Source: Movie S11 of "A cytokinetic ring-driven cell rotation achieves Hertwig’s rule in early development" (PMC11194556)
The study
The authors ask how the division axis is set relative to cell shape in early embryos enclosed in a shell. They work mainly with two-cell C. elegans embryos, and also film mouse zygotes placed in glass capillaries with different degrees of compression.

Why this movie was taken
It is the uncompressed case, for comparison with mildly and strongly compressed zygotes. One CD-1 (ICR) mouse zygote, without fluorescent markers, lies inside a glass capillary, with the zona pellucida around it. Differential interference contrast (DIC), focused on the central plane, at 37 °C and 5% CO2. Left: DIC image. Right: the same image, paler, with blue arrows for cytoplasmic flow measured by particle image velocimetry (PIV). The two filled circles are spindle poles, marked by hand in the first frame (anaphase onset) and then moved according to the local flow, so later positions are inferred. Printed clock (hh:mm) 00:00 to 01:19, 80 frames, about 1 min apart. Scale bar 20 µm.

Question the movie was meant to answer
How does the division axis behave over time in a zygote that is not compressed?

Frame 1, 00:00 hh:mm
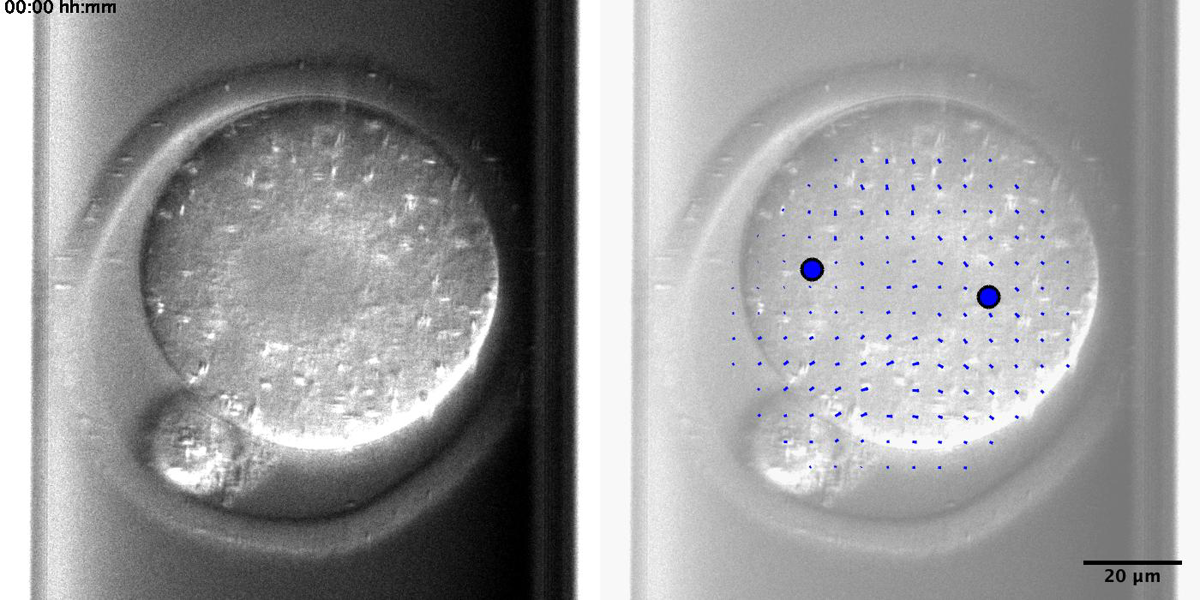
This is a one-cell mouse embryo at its first mitosis, a cell about 73 µm across with a polar body left from meiosis beside it. On the polar body's side, fluid in the perivitelline space separates the cell from the zona pellucida; on the far side the cortex lies against the zona. The cell therefore has room to shift or turn within this shell. Mouse zygotes lack centrioles; from other work, microtubules organised around the two parental chromosome sets build a barrel-shaped spindle with few astral microtubules. In anaphase the spindle separates the chromosomes and signals to the cortex, where an actomyosin ring then constricts between the poles. That constriction can push cytoplasm and the spindle remnant around, so the axis set at anaphase need not be the final one. The experiment asks whether the axis holds or turns when the shell imposes little elongation.

The cell is now at anaphase onset and has not begun to cleave: its outline is nearly circular, with no furrow. A smooth central zone largely free of granules probably marks the spindle region, which excludes organelles, though the chromosomes are not resolved. The hand-marked poles lie about 36 µm apart, on an axis nearly perpendicular to the capillary. Short PIV arrows indicate only slow cytoplasmic movement, and the round shape offers no obvious long axis to guide division.

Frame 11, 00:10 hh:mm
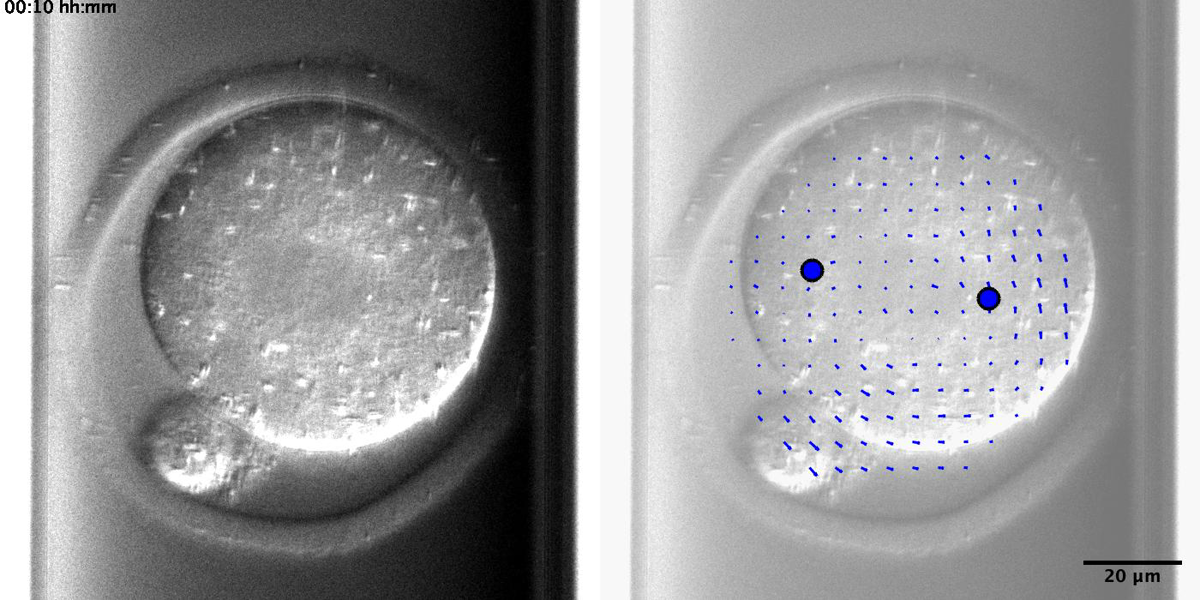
The zygote is still in the gap between anaphase onset and visible furrowing: ten minutes on, its outline remains nearly circular and no ingression has begun. The spindle is probably separating the chromosomes while its midzone starts signalling to the equatorial cortex through RhoA, but neither is visible without markers. The granule-poor central zone persists, so organelles have not yet refilled the spindle region.

Cytoplasmic flow is mostly weak and keeps changing direction. Two stronger episodes each last about one frame: at 00:06 the whole cytoplasm drifts nearly in parallel toward the polar body's side, and at 00:07 a curved drift runs back along the cortex near one pole. The first looks like a small shift of the whole cell and the second may be its partial recoil; neither is a sustained rotation. The inferred axis is therefore essentially unchanged, within 1° of its start. The constant pole spacing does not show that the spindle has stopped elongating, because the markers only follow surrounding flow.

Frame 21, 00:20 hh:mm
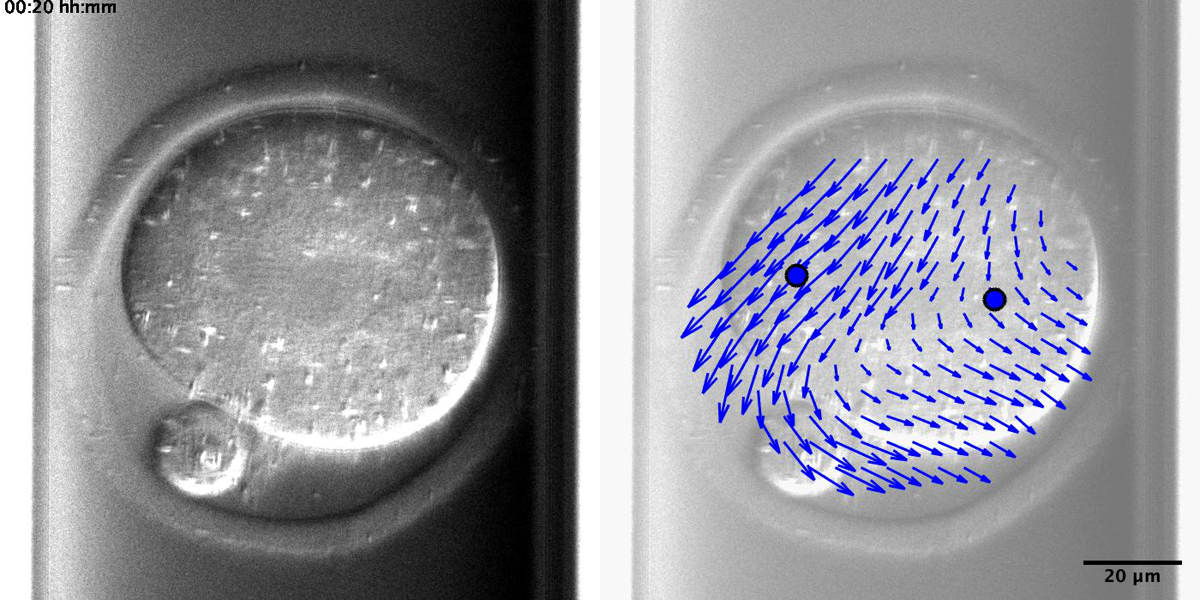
The zygote has begun the shape change that prepares cleavage: it lengthens along the spindle axis and narrows across it, from nearly round to about 76 by 69 µm, still without a distinct furrow. Equatorial actomyosin is probably starting to contract, perhaps with polar cortex relaxing, which squeezes cytoplasm outward; spindle elongation could contribute. The flow supports this. Apart from a brief, nearly parallel drift at 00:13–00:14 it is weak until about 00:15; from 00:16 it runs inward from the equator and outward, mainly toward the pole on the polar body's side. The inferred poles are carried apart, from about 36 to 41 µm, but this measures cytoplasmic stretching rather than the spindle itself. The granule-poor central zone persists.

From 00:19 the flow is much stronger and lopsided, running in opposite directions on the two sides of the axis, so a turning component joins the elongation. The inferred axis has turned only about 2°. The polar body also looks sharper and rounder, so part of this may be the whole cell shifting or rolling within the zona. Whether the turn is sustained is still open.

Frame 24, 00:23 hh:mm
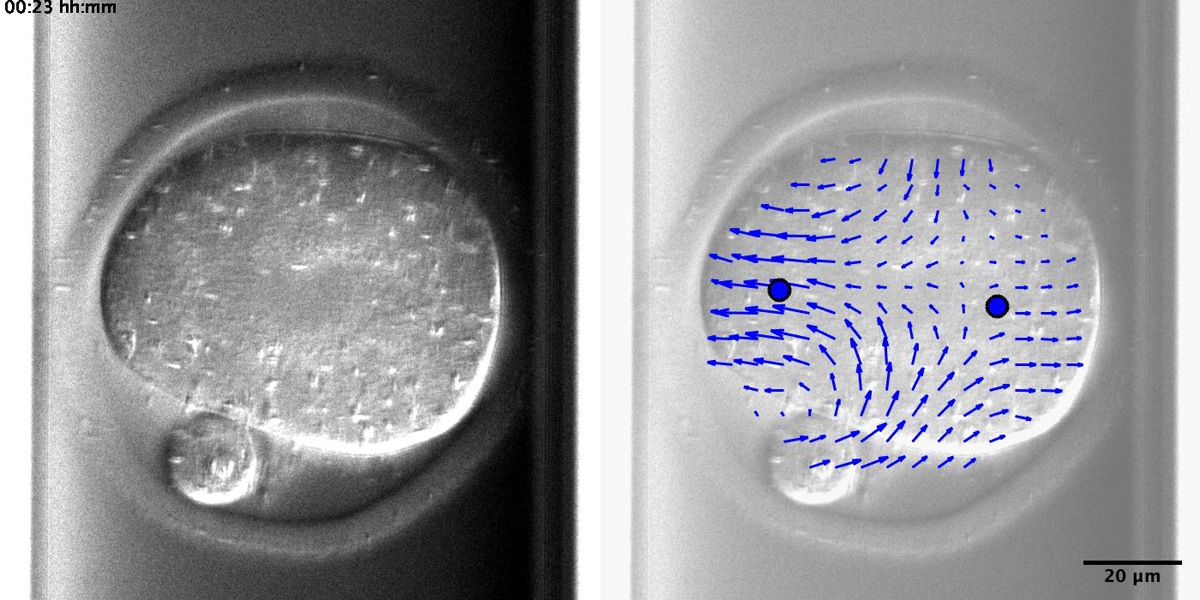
The zygote is now stretching actively into an ellipsoid before any distinct furrow appears: it goes from about 76 by 69 µm to 81 by 65 µm. Most of the gain comes at the pole on the polar body's side, which advances about 4 µm to lie close to the zona, while the opposite end barely moves. The equatorial cortex farther from the polar body flattens and pulls away from the zona, widening the perivitelline gap there. A broad equatorial band of actomyosin is probably contracting, initially more on that side, and pushing cytoplasm into the advancing pole.

The flow supports this. Until 00:22 it is dominated by strong drift toward that pole, partly whole-cell displacement; by 00:23 it is weaker and more balanced, entering from both equatorial sides and leaving toward both poles. The inferred poles separate from about 40 to 44 µm, while their axis tilts by only 2–3°. The turning flow seen at 00:20 has therefore largely given way to stretching. The polar body shifts slightly toward the equator, carried either by cortex or by whole-cell roll.

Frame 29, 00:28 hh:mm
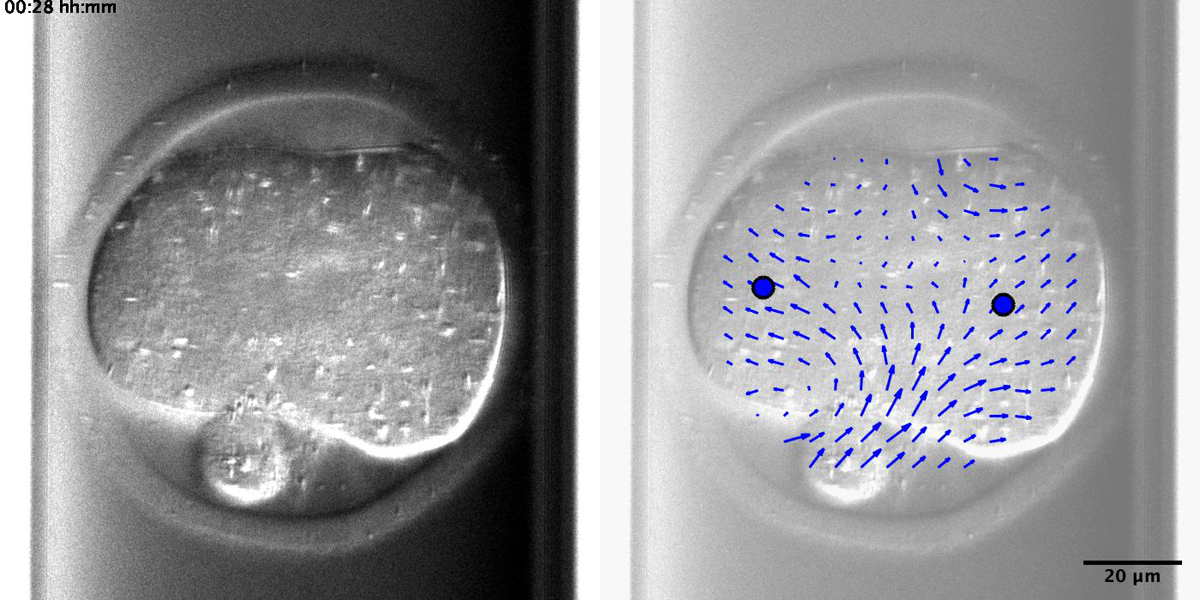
The zygote has begun to furrow. Its equatorial cortex, flat or convex at 00:23, turns concave beside the polar body from about 00:26, and a shallower dent appears opposite it by 00:27–00:28. The two indentations lie nearly across from each other, between the inferred poles, as expected if RhoA signalling from the spindle midzone has focused a broad contractile band into an actomyosin ring. Ingression is deeper on the polar-body side, where inward flow is also more persistent; strong inflow from the other side appears mainly around 00:27.

Cytoplasm pushed from the equator lengthens the cell to about 85 µm and carries the inferred poles from 44 to 49 µm apart, with almost no change in axis angle.

The polar body moves about 6 µm toward the furrow, yet granules near the cell centre shift only 1–2 µm, which argues against the whole-cell roll considered earlier. Granules just beneath the surface beside the polar body also move less than 1 µm along that surface, so the polar body slides past them. Either the thin cortex and membrane move over the granules beneath, or the polar body slides or rolls passively into the opening furrow.

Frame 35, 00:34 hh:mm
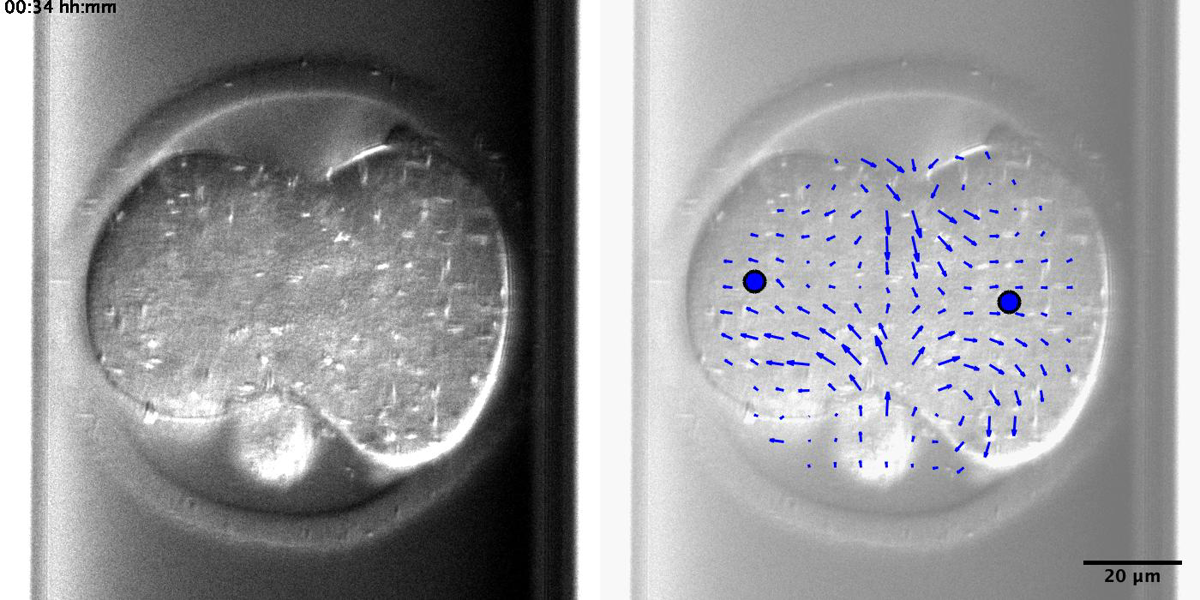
The zygote now constricts from both sides. Since 00:28 the neck has narrowed from about 55 to 45 µm, and the furrow opposite the polar body has sharpened from a shallow dent into a notch about 6 µm deeper, largely making up its lag. An actomyosin ring closing around the equator would explain this, though myosin is not labelled.

Cytoplasm enters from both furrows and divides toward the two future blastomeres. Brief surges toward one pole, around 00:31 and 00:33, do not persist. The cell barely lengthens, to about 86 µm, because both ends now lie against or close to the zona. Displaced cytoplasm probably rounds out the lobes instead, as flow curving into the lobe shoulders suggests.

The inferred poles reach about 52 µm apart while their axis tilts back by less than 1° toward its starting angle, remaining nearly perpendicular to the furrow plane. The polar body slides another 6 µm into the furrow mouth. Granules beneath the adjoining surface move inward with the furrow but hardly along it, and farther along the shoulder they move away from the furrow. Underlying cytoplasm therefore does not carry the polar body in; it may move with a thin surface layer or slide passively. Its blurring granules suggest it also rolls or leaves focus.

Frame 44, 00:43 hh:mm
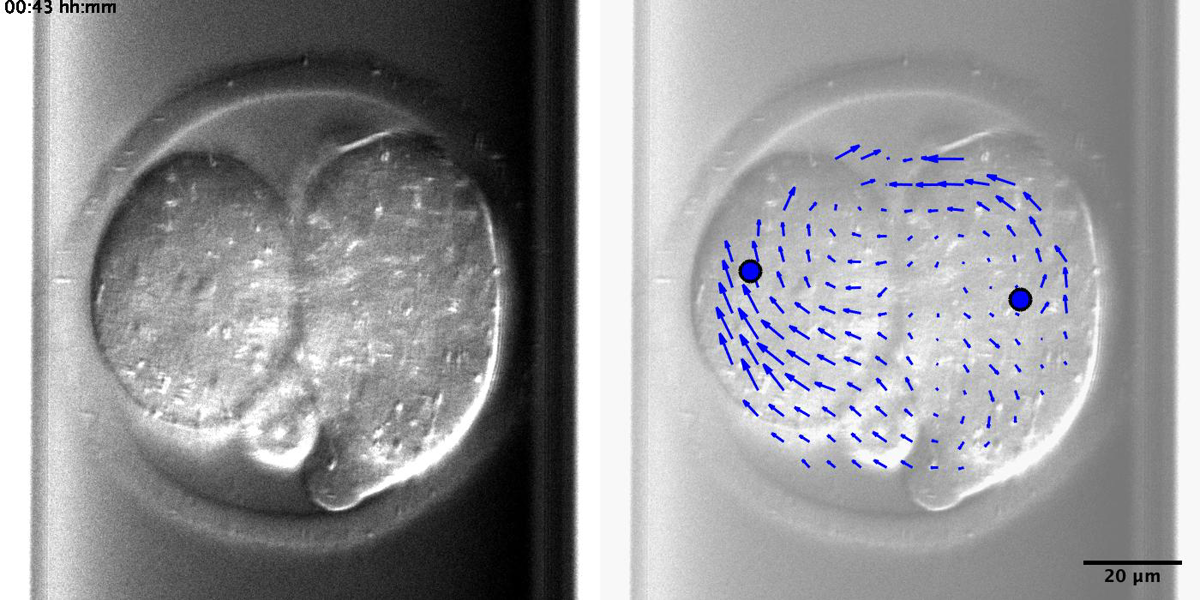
The zygote has now cleaved into what look like two blastomeres. The furrow opposite the polar body cuts inward, and from about 00:38 a faint line appears between the lobes; by 00:42–00:43 it runs from that furrow to the polar body. The actomyosin ring has probably closed nearly completely, leaving a midbody bridge, but DIC cannot show whether abscission has happened. In the blastomere away from the polar-body bulge, two faint smooth bodies appear at 00:42–00:43, inward of the inferred pole, perhaps the first sign of a re-forming nucleus.

The other blastomere pushes a rounded lobe past the polar body toward the zona. It appears around 00:36 and keeps growing for minutes, slower than a typical bleb, and granules lie inside it from about 00:38. Ring-driven pressure therefore probably extrudes granular cytoplasm through weaker cortex. Meanwhile the embryo shortens from about 86 to 83 µm as its halves round up.

Flow shifts from furrow inflow through brief surges to drift along both outer cortices, away from the polar body's side. These mirror-image flows, partly displacement of the embryo, do not make a common rotation. The inferred poles reach about 55 µm apart, and the axis tilts about 1° further back toward its starting angle, so it has held through cleavage.

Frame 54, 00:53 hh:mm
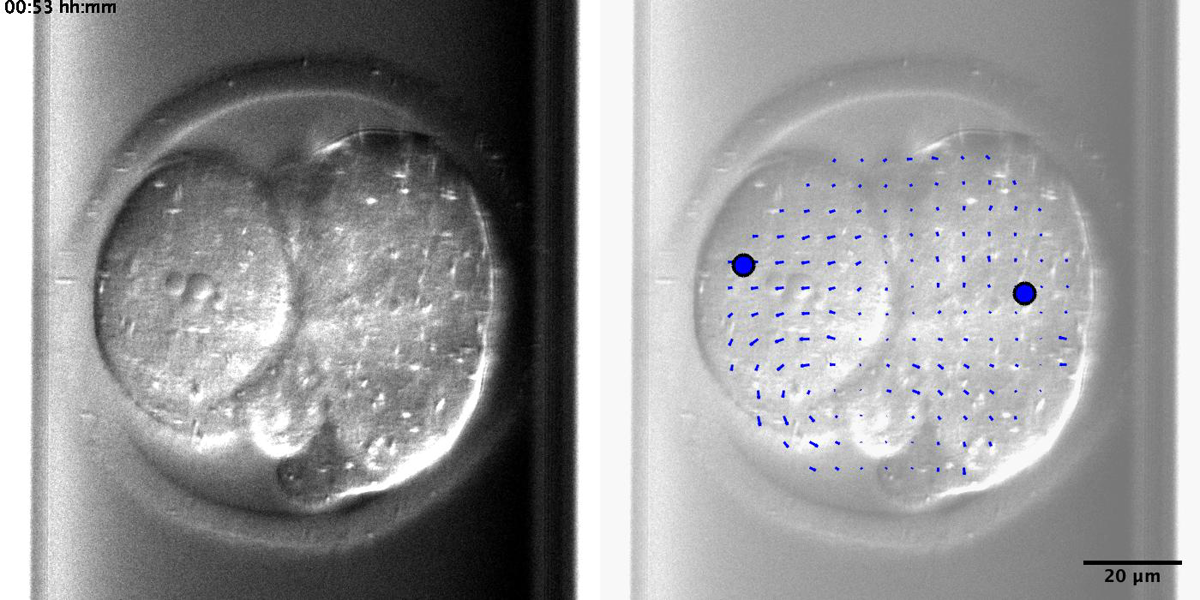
The two blastomeres settle after cleavage, and at least one is rebuilding its nucleus, most likely. In the blastomere away from the lobe, the two faint smooth bodies sharpen and enlarge, the best resolved from about 2 to 3 µm across, and a third becomes clear by 00:47–00:48. They lie inward of the inferred pole, where the segregated chromosomes should be. They are probably nucleolus precursor bodies, the compact smooth spheres inside early mouse embryo nuclei (PMC11065130); the compressed zygotes of this study form similar spheres in both daughters. Separate nuclear vesicles or vacuoles remain possible, since no nuclear outline is resolved here. No such structure is visible in the sister, whose nucleus may be out of focus.

The border between the cells sharpens into an arc as the first blastomere rounds and bulges toward its sister. The sister spreads around it: its granule-containing lobe broadens beneath the polar body, and its shoulder fills part of the opposite notch. The first cell may therefore have higher cortical tension, though overlap in depth could contribute.

Flow still crosses the embryo at 00:46 but is weak by 00:53, as expected once cleavage forces relax. The inferred poles reach about 58 µm apart, and the axis wavers by less than 1°, so it holds.

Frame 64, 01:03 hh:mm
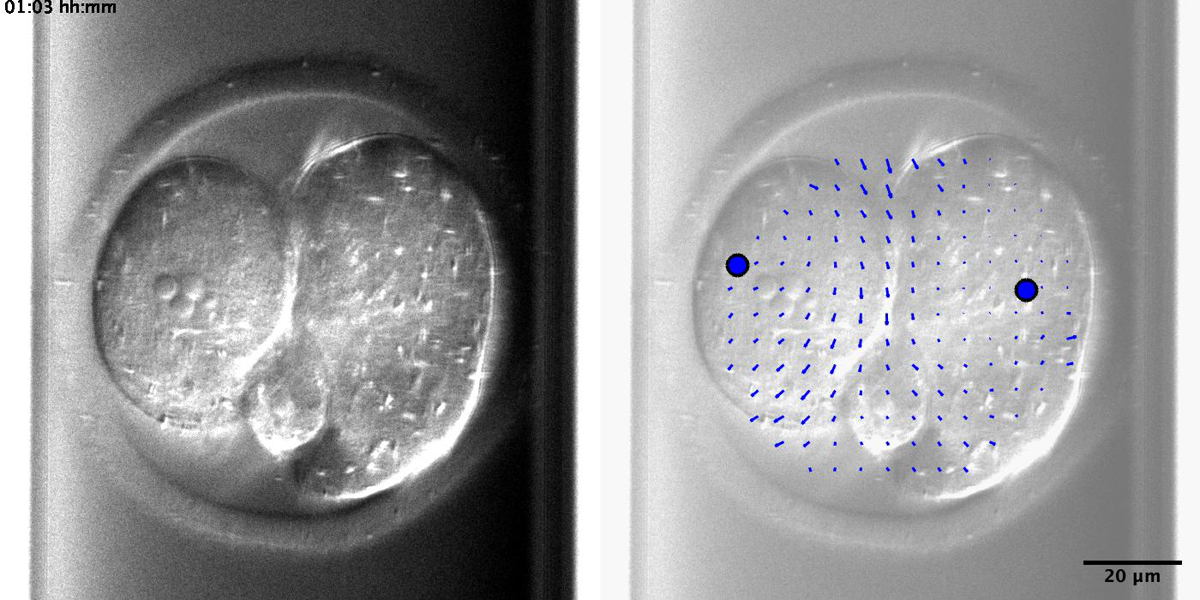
The two blastomeres are relaxing into a more even contact after cleavage. At 00:53 the first cell bulged into its sister. By 01:03 the upper part of their border is nearly straight, and the lower part slants along the polar body. The sister is rounding up: its lobe beneath the polar body draws in, and its shoulder retreats from the opposite notch, which deepens. Cortical tension in the sister has probably recovered, so the difference proposed earlier looks temporary. Fine streaks at that notch from about 01:00 may be membrane folds or strands left as surfaces separate.

The polar body now shows a tapered outline wedged between the cells, probably because less overlapping cytoplasm hides it. In the first blastomere a fourth smooth body comes into view by about 00:58, and the best resolved grows from about 3.3 to 3.9 µm. Steady growth in one cluster fits nucleolus precursor bodies in a re-forming nucleus, though vacuoles are not excluded.

The strong, nearly parallel flow at 00:55 fades by 00:56 and partly reverses at 00:57, suggesting brief whole-embryo displacement and return; later flow follows the reshaping border. The inferred poles reach about 59 µm apart and turn less than 1°, so the axis still holds.

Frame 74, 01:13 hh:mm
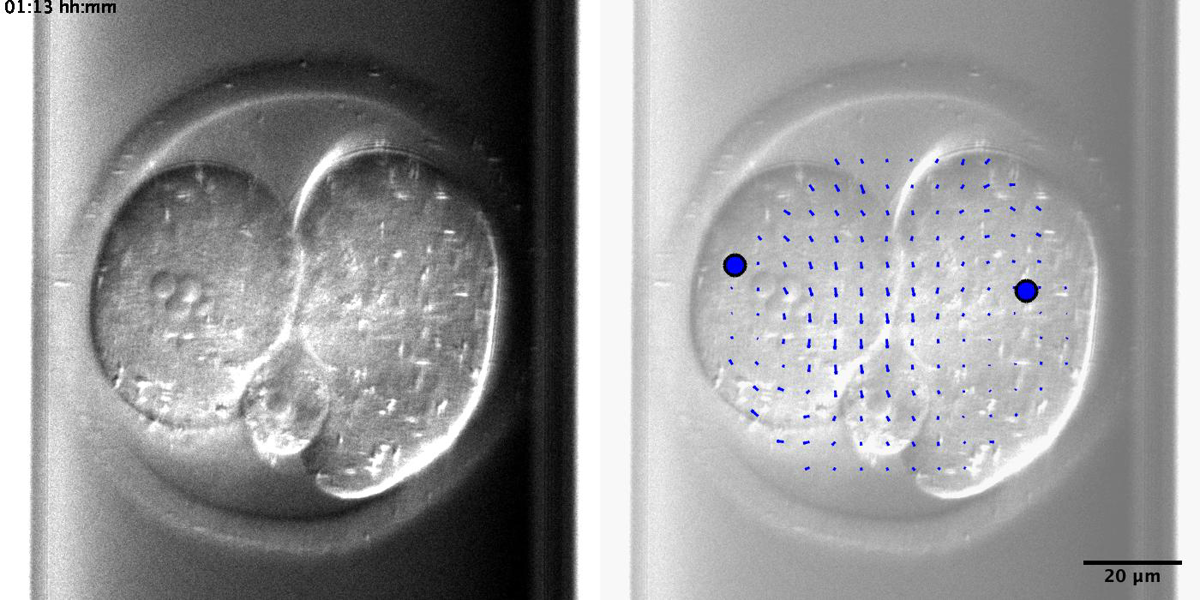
The blastomeres are rounding further and reducing their contact, most clearly in the sister cell. Its shoulder draws back from the notch opposite the polar body, so the notch opens several micrometres deeper, and the cell shortens along the border from about 74 to 71 µm. Recovering cortical tension, with adhesion still weak at this stage, would explain this. The fine streaks at the notch gradually give way to a smooth, curved cell edge, favouring surfaces peeling apart or membrane folds flattening over lasting strands.

Beside the polar body, the sister's lobe keeps withdrawing and ends in a rounded tip. A line branching from the border along the polar body's inner side, faint at about 01:07, is clear by 01:12–01:13, probably the sister's edge coming into view as overlap decreases. The smooth bodies persist in the first blastomere, their growth now slowing (the best resolved is about 4 µm across), still most likely nucleolus precursor bodies but not proven.

Strong flow at 01:05 and 01:11 is nearly parallel across both cells and brief, so probably whole-embryo displacement. The inferred poles stay about 59–60 µm apart with no measurable turn: the axis holds.

